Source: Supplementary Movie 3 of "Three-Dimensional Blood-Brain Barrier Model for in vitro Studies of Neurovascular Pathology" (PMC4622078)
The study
The authors grow rat brain endothelial cells (line RBE4) as a tube-like lining on all surfaces of a compartment in a PDMS microfluidic device, as a model of the blood-brain barrier, and test how it behaves towards dyes, immune cells, inflammatory stimuli and ischemia-like conditions.

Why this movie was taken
It belongs to the neutrophil transmigration assay. Human neutrophils (label NF, green membrane dye) were loaded into the compartment lined with RBE4 cells (red membrane dye), the "blood" side, at the top of the frame. Collagen-filled migration channels run downward from it. The chemoattractant IL-8 (100 nM, label IL8) was placed in the compartment on the far side and left for 2 h beforehand to form a gradient. Fluorescence is overlaid on a grey transmitted-light image. Single panel, 7 frames; the printed clock runs from 100 to 112 min, about 2 min per frame. The length of the white scale bar is not stated for the movie (50 µm in the related figure).

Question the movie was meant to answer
How do the neutrophils behave in the RBE4-lined compartment when IL-8 is on the other side, and where are they relative to the channels over time?

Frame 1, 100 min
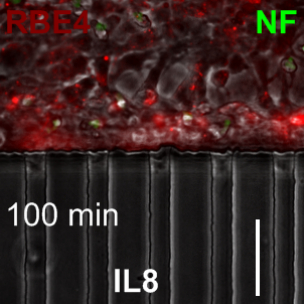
The RBE4 endothelial cells form the barrier here: a lining over the blood-side compartment that also covers the mouths of the collagen-filled channels. In brain vessels, such cells are joined by tight junctions and limit leukocyte entry. Neutrophils sense IL-8 through CXCR1 and CXCR2, polarize with actin-driven protrusion at the front and myosin contraction at the rear, and crawl up the gradient. To exit blood they normally also adhere through integrins and squeeze between or through endothelial cells. The experiment asks whether IL-8 beyond the channels draws them to this barrier and across it.

At 100 min the lining is populated but no neutrophil has visibly crossed. RBE4 membrane dye is strongest along the wall beside the channels, probably because the lining is seen edge-on there, and it stops at the channel mouths. About a dozen NF-labelled cells lie among the endothelial cells, several within a cell or two of that wall. Some are compact; a few look elongated, consistent with polarized crawling, though one frame cannot show movement. The channels contain no NF signal. The neutrophils near the wall may be responding to IL-8, but scattered loading could also place them there, and this projection-like view cannot tell whether they lie on, within or beneath the endothelium.

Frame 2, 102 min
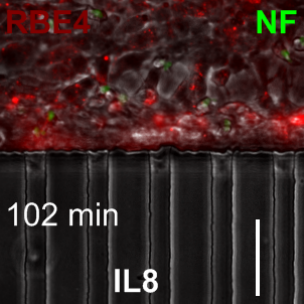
The neutrophils are actively crawling over or through the endothelial layer, but they are not yet moving as a group toward IL-8. In two minutes most NF-labelled cells have changed position, while the channel walls and the RBE4 outlines in transmitted light hold still to within a micrometre, which rules out a shift of the whole field. Displacements in different directions also argue against bulk flow. Two minutes between frames is long for such fast cells, so most identities are uncertain.

Near the wall, one neutrophil has left its place above the second channel's mouth, and another is gone from between the third and fourth, perhaps the cell now lying about 15 µm away and farther from the wall. One close to the fourth channel stays put but draws in from a long outline to a shorter one. This suggests cycles of protrusion, contraction and adhesion, with crawling cells probably probing the endothelium.

NF signal is still absent from the channels, and cells near the wall have not increased. The gradient inside the compartment may be shallow, or the endothelium may limit IL-8 entry; neither is measured here.

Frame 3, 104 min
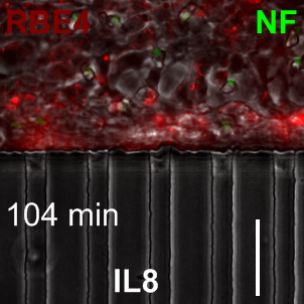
The neutrophils keep crawling, but this interval takes several away from the IL-8 side. If the nearest matching positions are the same cells, three in the middle of the compartment moved back from the wall: one above the second channel, one above the third and one above the fourth. They covered up to roughly 20 µm in two minutes if the bar is 50 µm, a normal crawling speed for neutrophils. The RBE4 cells stay in place.

A minority linger near the wall. The neutrophil by the fourth channel has now held its place for two intervals while its NF outline changes, so it is probably adherent and probing. Those by the first channel rearrange mainly sideways; at most one edges a few micrometres closer to the wall.

With no NF signal in the channels, this looks more like random searching than chemotaxis. Directional cues on the blood side may be weak, or uniform enough IL-8 there may stimulate motility without steering it.

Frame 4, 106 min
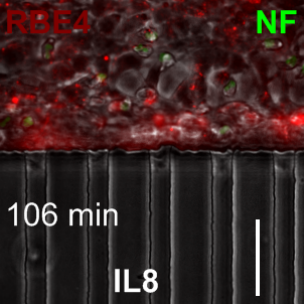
The neutrophils keep searching the endothelium, and the backward drift of the last interval does not persist. If nearest matches hold, the cells above the second and third channels shift a short way sideways and slightly toward the wall. The longest moves belong to cells from the far side of the view: two or three leave it and NF-labelled cells appear some 10–20 µm nearer the wall, steps of about 25 µm if they are the same cells. Such reversals fit a wandering search better than steady chemotaxis or retreat, though a weak bias toward IL-8 could be hidden in so few, uncertain steps.

Nearer the wall, movement is more restrained. The two neutrophils by the first channel apparently slide along the wall, one between the second and third channels holds position, and the one by the fourth advances only about 3 µm while its NF outline swings round to a different slant. Stronger adhesion or crowding by RBE4 cells could slow them. The cell above it changes from a lopsided to a rounder outline, probably repolarizing, although its off-centre NF signal at 104 min may partly reflect movement between exposures.

No channel contains NF signal, so no crossing is visible.

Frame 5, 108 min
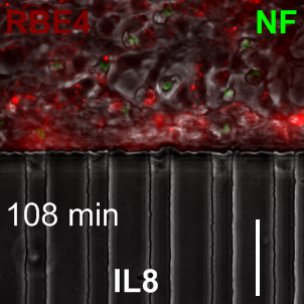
Several neutrophils now move toward the IL-8 side, but others go the opposite way. If nearest matches hold, the one above the third channel advances about 19 µm, assuming a 50 µm bar. It moves from the edge of a smooth, RBE4-poor patch to inside it, perhaps a thin endothelial region or a gap offering little resistance. A neutrophil beside the first channel moves about 12 µm diagonally to lie just above its mouth. Its NF signal is about as strong as before, so nothing here shows that it has sunk into the endothelium.

Meanwhile, two cells deeper in the compartment appear to retreat, so a shared chemotactic response remains unproven. The wall-side neutrophil near the fourth channel shifts only about 1 µm, and its obliquely held NF outline tilts slightly more toward the wall, consistent with a cell that stays adherent. The channels still contain no NF signal: reaching the barrier has not become crossing.

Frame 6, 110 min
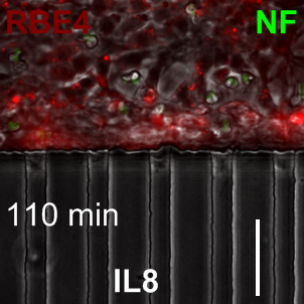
The neutrophils are still searching, and three hold close to the barrier without crossing it. The one at the first channel's mouth, the cell between the second and third channels and the wall-side cell at the fourth each shift 2 µm or less. Firmer adhesion or crowding by RBE4 cells probably slows them. The first of these loses about a quarter of its NF signal, which may reflect a small change in depth or focus but does not show entry; the one at the fourth now points its long axis at the wall, probably renewed polarization while adherent.

Deeper neutrophils move much faster. The smooth patch above the third channel is now empty. Its occupant may have moved about 16 µm toward the wall, where a new, weakly NF-labelled cell sits, or into the neighbouring patch, where a two-lobed neutrophil has appeared; that neutrophil could instead have come from above the second channel. The vacated patch shows no obvious hole, so the neutrophil probably crawled across its surface.

Three neutrophils now lie close together above the fourth channel, a third having joined two already there. Leukotriene B4 relay can gather neutrophils (PMC9576560), but chance convergence is equally plausible. The RBE4 dye picture, held unchanged since 100 min, is renewed here and keeps the same large-scale layout to within about a micrometre, so the lining has not been disrupted by this traffic. The channels remain free of NF signal.

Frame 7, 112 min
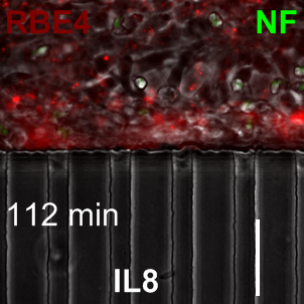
The neutrophils end the movie still searching, with none seen crossing toward IL-8. The channel walls and the endothelial cells in transmitted light shift sideways together by about 15 µm, so that shared displacement is field movement, not migration.

Measured against the channels, the cells at the first channel's mouth, between the second and third, and at the fourth move only about 2 µm, consistent with firm adhesion or crowding. The weakly labelled cell seen above the third channel near the wall at 110 min no longer shows NF signal there; it has probably moved off or left focus, and it does not appear in the channel. Deeper neutrophils travel about 3–15 µm in mixed directions. The two-lobed cell has probably rounded up and moved sideways, while the trio above the fourth channel spreads apart, one probably nearing the wall. This loosening gives no support to sustained, relay-driven swarming.

The RBE4 dye pattern does not shift with its cells because the 110 min dye image is still displayed, so overlap between NF and dye says nothing about depth here.

The channels remain without NF signal. Over 12 minutes the neutrophils are motile and reach the barrier, but neither clear chemotaxis nor transmigration is shown.

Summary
RBE4 cells line the blood-side compartment and the channel mouths, so neutrophils must breach this lining to reach IL-8. IL-8 is known to act through CXCR1/2, promoting actin-driven crawling and integrin adhesion. From 100 to 112 min the neutrophils crawl among the RBE4 cells without advancing as a group: only three to five lie within 30 µm of the wall at any time. If nearest matches are right, several back away from the barrier at 102–104 min, the drift stops by 106, and steps are mixed at 108, when one approaches the first channel's mouth. Deeper cells typically cover about 11 µm in two minutes, some 20–25 µm, if the bar is 50 µm, while wall-side cells shift about 3 µm, probably through adhesion or crowding. At 110 min three gather above the fourth channel; by 112 they spread apart. The field shifts sideways at 112. The RBE4 dye image is held from 100 to 108 min and renewed only at 110, so evidence that the lining stays in place comes from transmitted light and from that one renewal. No NF signal enters the visible channels.

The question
The movie answers this largely for position, only partly for behaviour. Neutrophils are motile, change shape and reach the barrier, and a few stay near channel mouths, notably at the first and fourth channels from 108 to 112 min. In all seven frames NF-labelled cells remain on the blood side. The paper's wide-field movie (Supplementary Movie 1), of which this is a close-up, shows no NF-labelled cell in the channels from 0 to 120 min, so earlier crossings out of this view are unlikely. The comparison movies show that the setup can work: without endothelium, neutrophils travel through the channels toward IL-8, and across a HUVEC lining several enter one channel within about 20 min. The RBE4 lining is therefore associated with a block, although RBE4 cells in other work form a poor barrier to small molecules (PMC5972182); human neutrophils may also engage rat adhesion molecules poorly. Chemotaxis toward IL-8 is not shown, because tracks are short, identities uncertain and there is no IL-8-free control. Entry into the lining cannot be excluded without depth information.

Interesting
First, neutrophils near the wall are slower than deeper ones (100–112 min). Local IL-8 or adhesion ligands might arrest them, or packed RBE4 cells might obstruct them. Moderate confidence; few cells. Track many at 10–20 s intervals with and without IL-8, then block β2 integrins.

Second, two smooth, rounded patches, one between the second and third channels and one just beyond the third, persist throughout while neutrophils visit and leave them (108–112 min). They could be thin endothelium, domes lifted by fluid, or gaps. I am confident they persist, unsure what they are. Confocal stacks with ZO-1 and nuclear staining, plus dextran leakage, would distinguish these.

Third, in several neutrophils NF signal sits off-centre within or beside the transmitted-light outline (104 min above the third and fourth channels; 108 min at the far side of the view). Membrane might concentrate at the rear uropod, or the cell moved between exposures. Low confidence. Simultaneous imaging with uropod and actin markers would tell.

